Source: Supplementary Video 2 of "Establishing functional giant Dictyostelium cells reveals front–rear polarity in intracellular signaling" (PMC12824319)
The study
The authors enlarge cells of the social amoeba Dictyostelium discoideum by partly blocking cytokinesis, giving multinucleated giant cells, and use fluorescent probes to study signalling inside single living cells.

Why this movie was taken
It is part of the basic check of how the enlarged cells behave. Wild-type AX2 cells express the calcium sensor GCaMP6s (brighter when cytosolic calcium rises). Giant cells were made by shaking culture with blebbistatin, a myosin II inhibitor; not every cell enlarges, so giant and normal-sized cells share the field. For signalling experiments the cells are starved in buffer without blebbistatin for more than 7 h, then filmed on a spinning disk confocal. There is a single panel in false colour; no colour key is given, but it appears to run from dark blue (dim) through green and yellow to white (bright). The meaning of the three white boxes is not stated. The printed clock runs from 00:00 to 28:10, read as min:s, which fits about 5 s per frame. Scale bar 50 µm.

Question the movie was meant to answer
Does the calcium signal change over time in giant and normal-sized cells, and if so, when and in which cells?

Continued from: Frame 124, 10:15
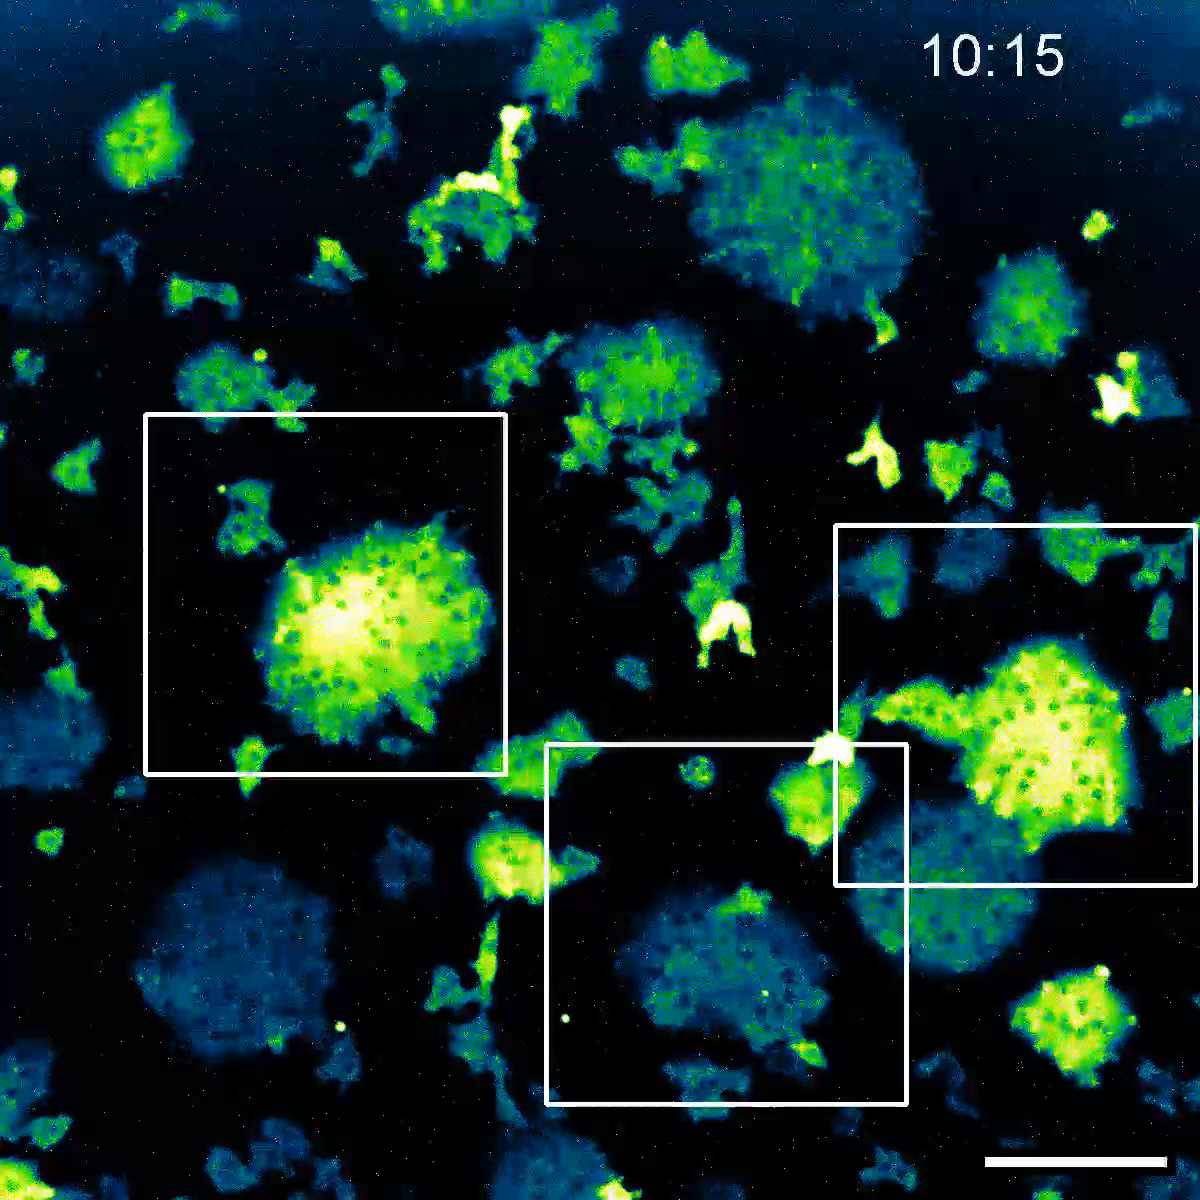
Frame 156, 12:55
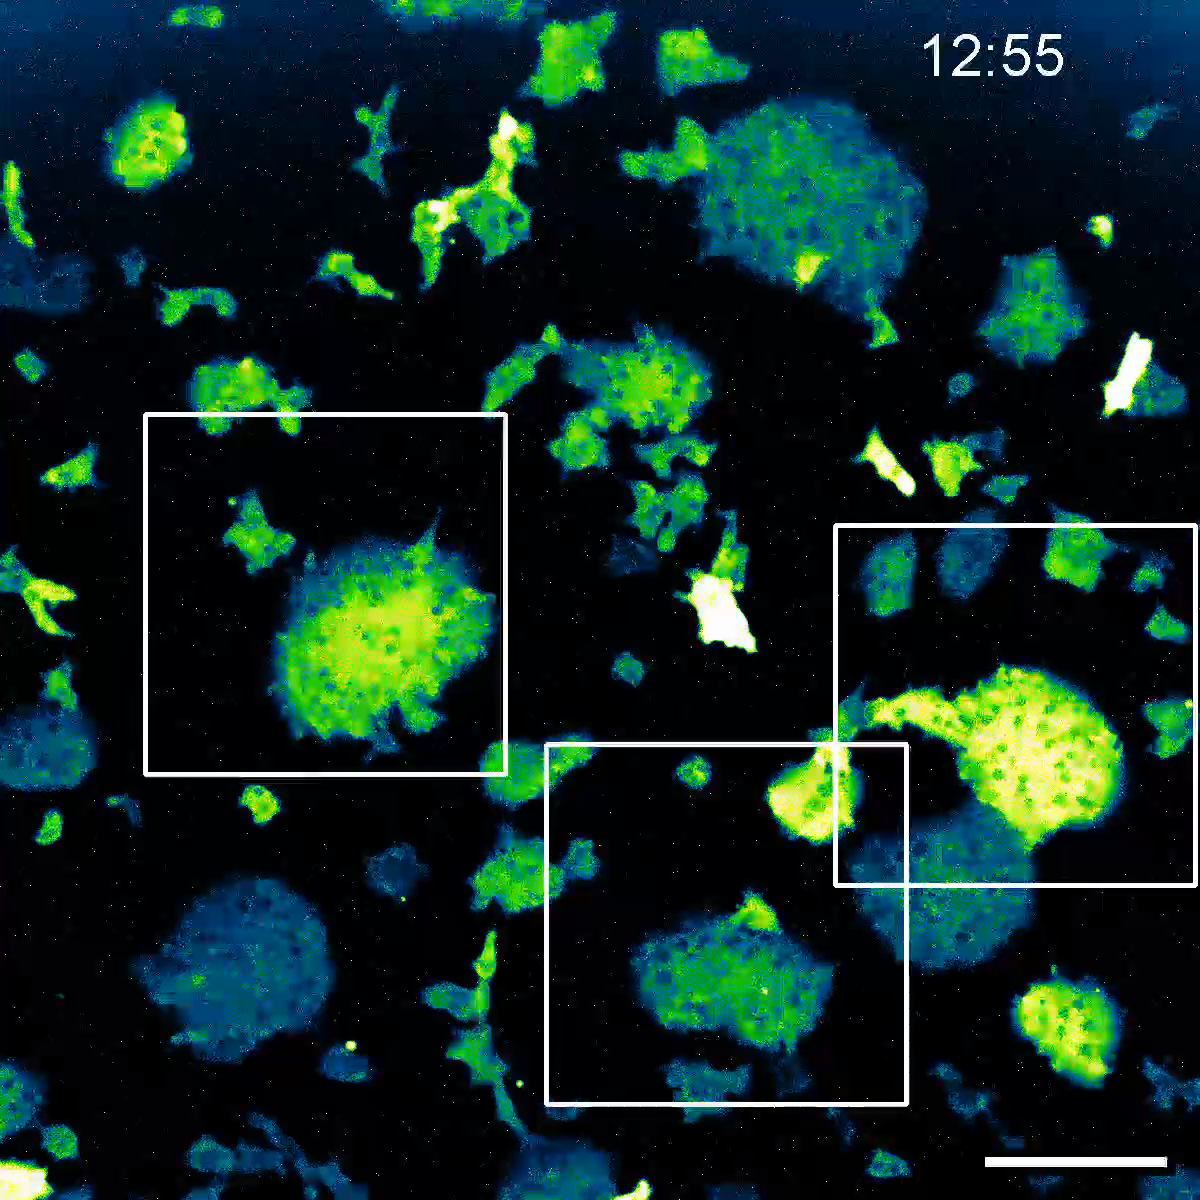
The giants pass through a shared calcium low after the burst and recover together, while smaller cells still fire alone. The left-box giant completes its second rise at 10:20 and has cleared by 10:30. The lower-box, lower-left, left-box and right-box giants and the large cell at the left edge all sit below their signal before the burst at about 10:30–11:00, then climb between about 11:10 and 12:00. The lower-left giant returns almost to its earlier level, the lower-box giant holds an intermediate one, and the left- and right-box giants brighten further around 12:00.

A common dip followed by recovery over one and a half to two minutes suggests that pumps or closed channels briefly hold calcium under its resting level, and that entry then restores it. Slight compaction of the lower-box giant and rounding of the right-box giant could add thickness, but shape change is unlikely to keep the same time in several separate cells.

The mid-sized cell beside the lower box clears its calcium by 10:25. Just below it, an elongated small cell saturates at 11:35 and is dim by 12:00, without a matching flash in its neighbours, so excitation there stays within one cell.

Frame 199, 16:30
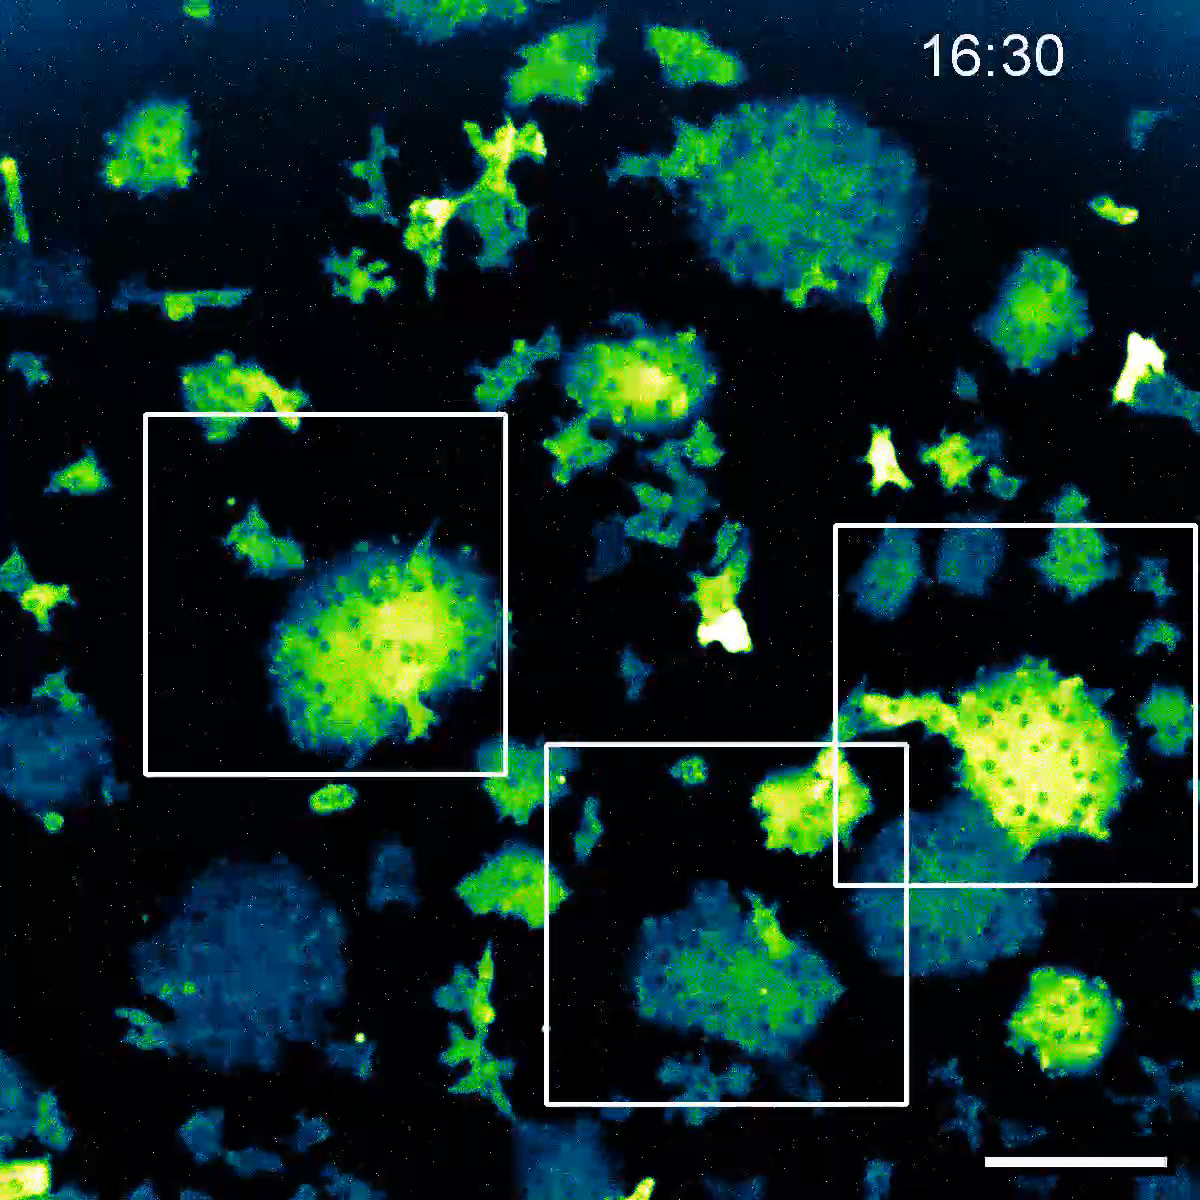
The giants stay in their quiet phase while smaller cells go on firing singly, some of them in quick succession. The small cell on the lower-box giant's upper margin saturates at 13:30, is dim by 14:05 and partly brightens again at 14:40. The one at the left-box giant's lower margin flashes at about 14:00, 14:50, 15:15 and 16:15. Repeats 25–70 s apart, and irregular, are much shorter than the eight minutes between giant bursts, so they probably reflect each cell's own release and refilling rather than a shared cAMP pulse. Neither adjoining giant follows with a whole-cell transient, and the sharp boundaries fit separate membranes.

The right-box giant rises toward saturation at 14:40–15:20 and eases by 15:55 with little change in outline, which favours a modest calcium rise over thickening. The mid-sized cell above centre peaks at 14:40 and is bright again at 16:30. The lower-left giant spreads and dims slightly, probably through thinning. If the eight-minute interval is a real rhythm, the giants should fire together again near 17:30–18:15.

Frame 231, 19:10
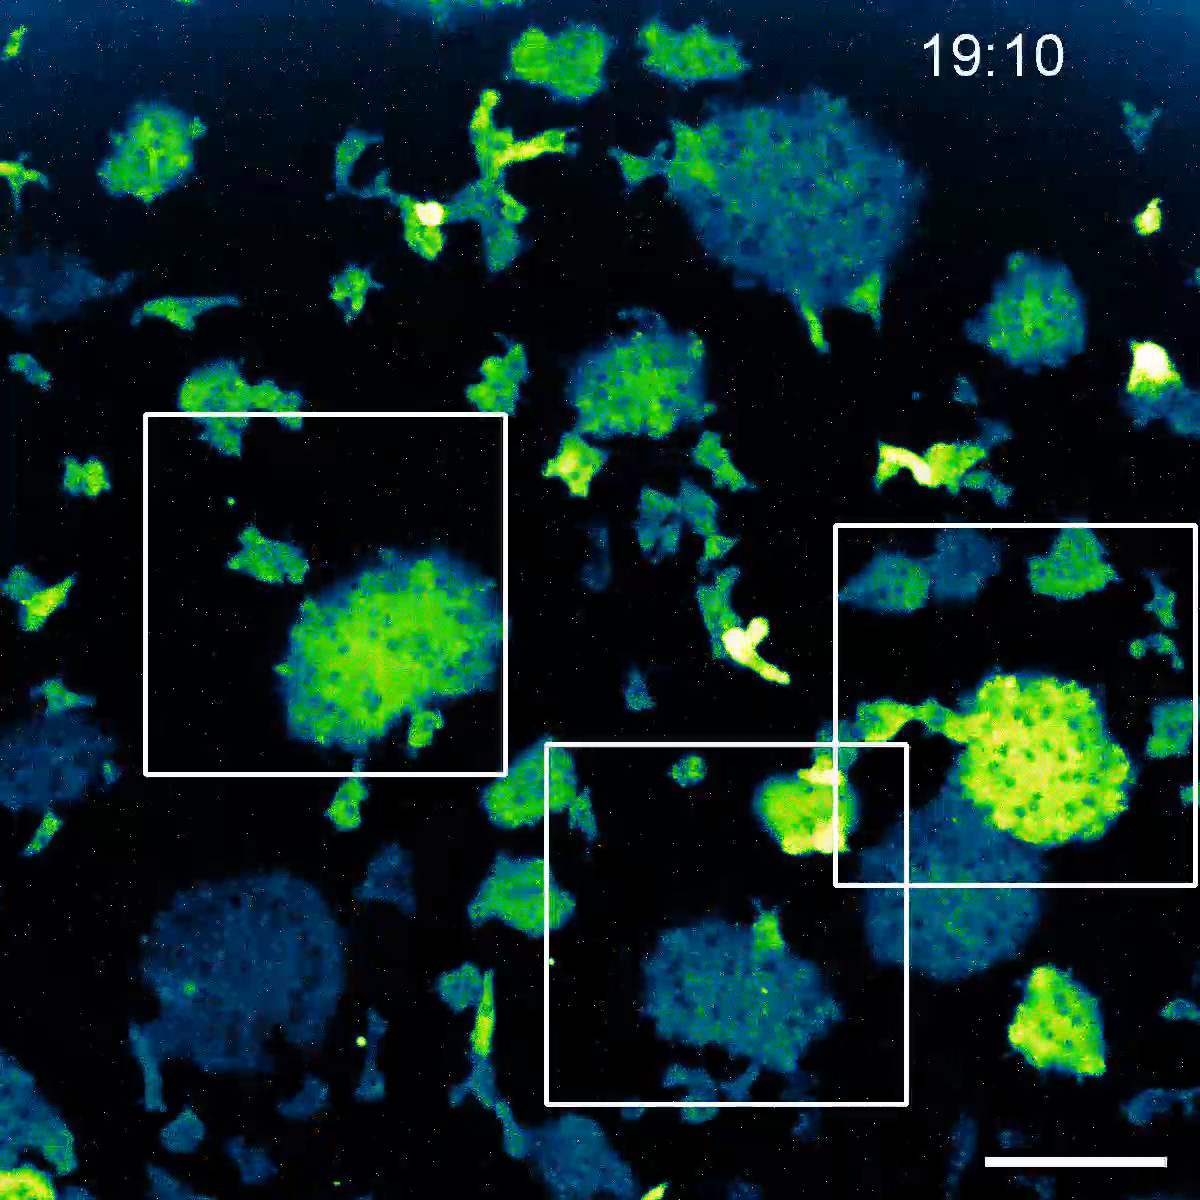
The giants fire together a third time, at the predicted moment and in almost the same order, so a recurring stimulus is now very likely. GCaMP6s rises in the bottom-edge and lower-box giants by 17:50, in the lower-left giant by 17:55, in the right-box giant and the large left-edge cell by 18:00, in the left-box giant by 18:05, in the top giant by 18:15 and, weakly, in the dim giant touching the right-box one at 18:20. Only the right-box giant fully saturates. The left-box giant brightens slightly again at 18:35, and all have fallen by 18:45 with little change in outline.

Onsets come about 8 min 15 s after the second burst. Apart from the late dim giant, their order fits a front moving up the field at about 520 µm/min, a plausible speed for a relayed cAMP wave. The top, lower-left and dim giants respond less with each burst, so their excitability or the stimulus is probably weakening.

Most giants then settle dimmer than before, again consistent with transient over-clearance. Most small cells show no matching rise; one at the right-box margin flashes alone at 16:55–17:00, before the burst.

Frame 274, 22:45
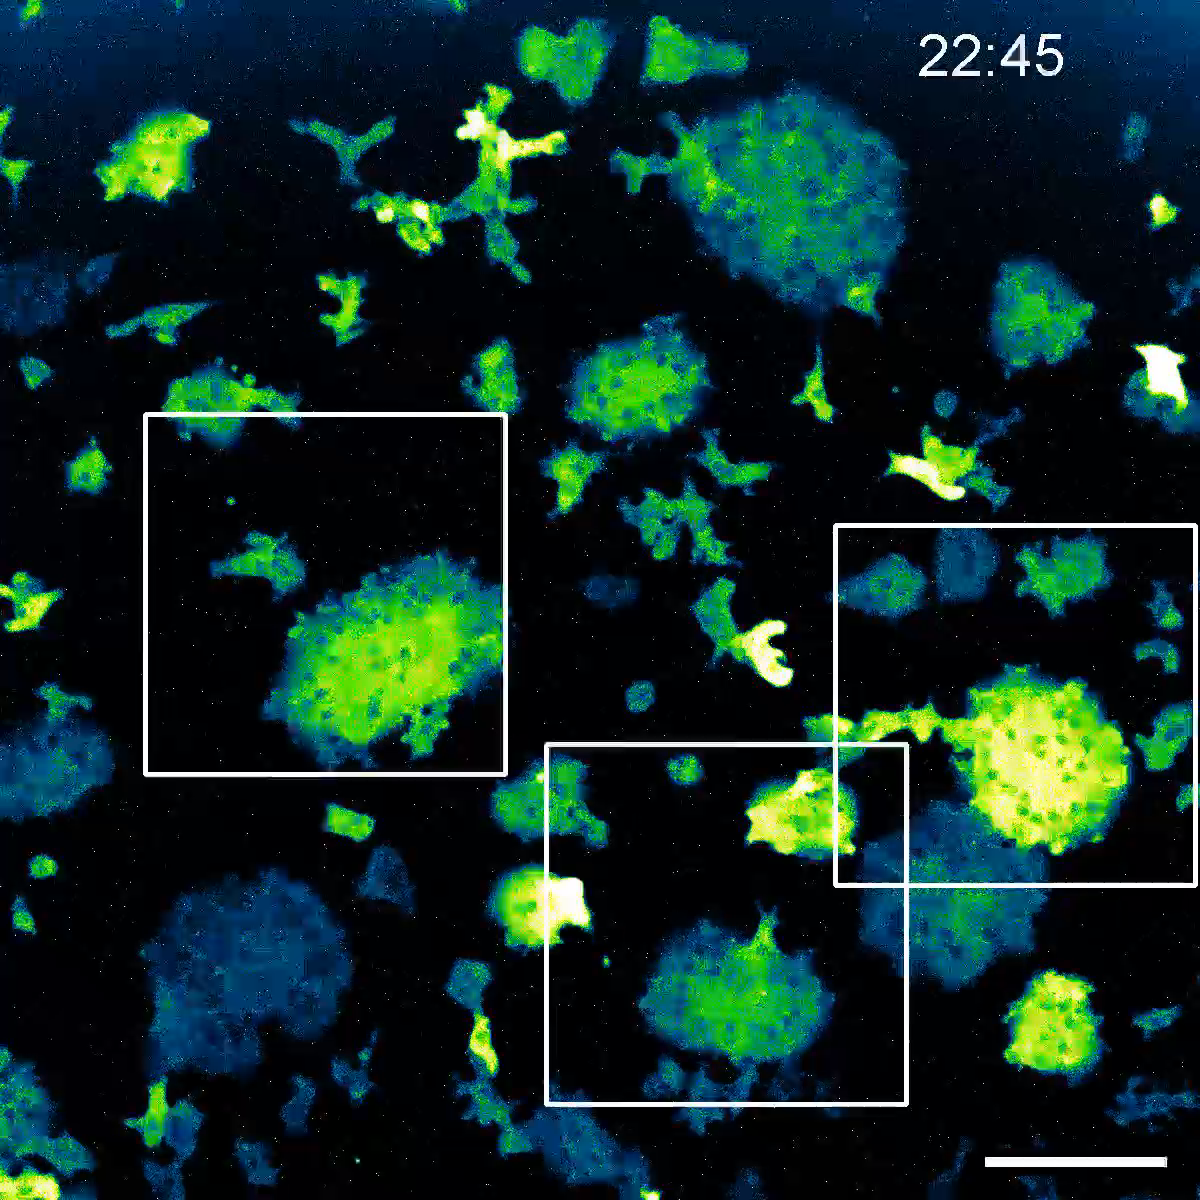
The giants are between bursts, and calcium in their cytoplasm drifts instead of spiking. The lower-box giant recovers from its post-burst low by about 20:00–20:20 and then holds an intermediate level, repeating its recovery after the second burst. The large cell at the left edge recovers over the same period, and the lower-left giant recovers only partly. This supports a temporary over-clearance that pumps and calcium entry then rebalance. The left-box giant brightens gradually to about 21:35 and eases, while the right-box giant climbs toward saturation by 22:10 and stays there. These slow changes could be modest calcium rises or thickening.

Smaller cells still fire alone. The mid-sized cell at the lower box's left edge brightens at 19:45, recovers by 20:20 and is much brighter at 22:45, with one end saturated. That end may be a separate small cell pressed against it, so a calcium gradient within one cytoplasm is not established. The mid-sized cell at upper right flashes at 20:10. The small cell on the lower-box giant brightens around 21:35 without a matching giant response. An eight-minute rhythm would put the next giant burst near 25:45–26:30.

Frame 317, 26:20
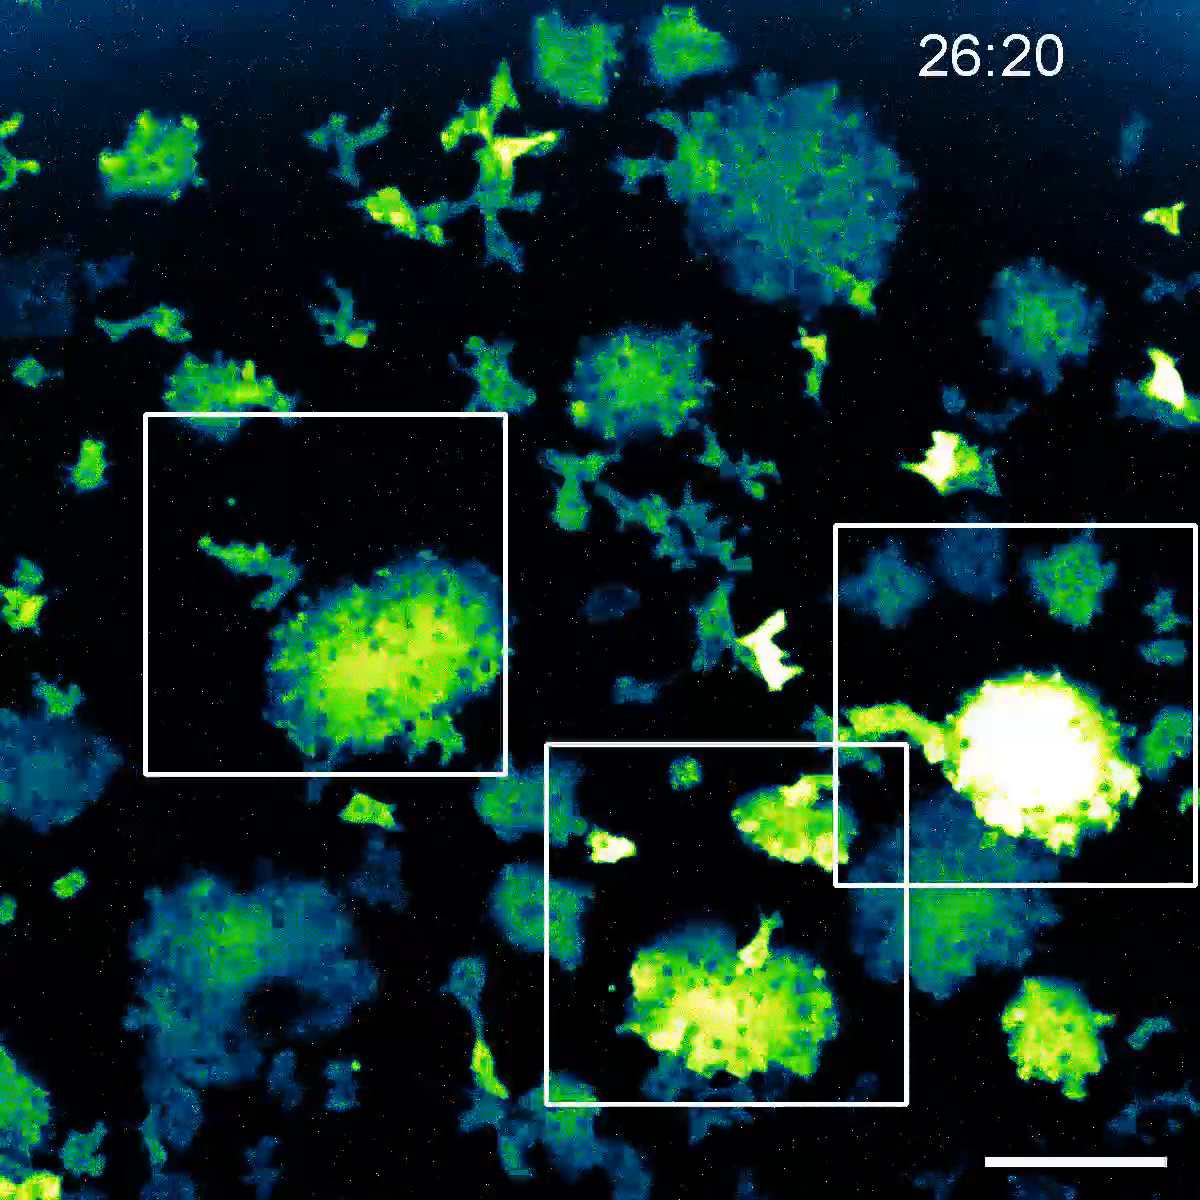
The giants begin a fourth calcium burst inside the predicted window, strengthening the case for a recurring stimulus such as a cAMP pulse. The lower-box giant is brightening by 26:10 and near saturation at 26:15, while its outline changes little. The right-box giant follows within about 3 s and is saturated by 26:20, when the lower-left giant and the large cell at the left edge have also brightened. The left-box giant is only starting to rise and the top giant is still dim, as expected from the earlier bottom-to-top order. The lower-left response is weak and confined mainly to its centre, continuing its decline from burst to burst, although cell thickness also shapes the signal.

Part of the dim giant touching the right-box one brightens at 26:15–26:20. In the first burst it also showed a faint early rise before its main transient, so this need not change the order.

A small cell in the lower box saturates with the burst. Others keep their own timing: the mid-sized cell above centre brightens at about 23:20 and again at 24:25, though its earlier intervals were irregular, and the small cell beneath the left-box giant flashes at 25:10 without that giant following.

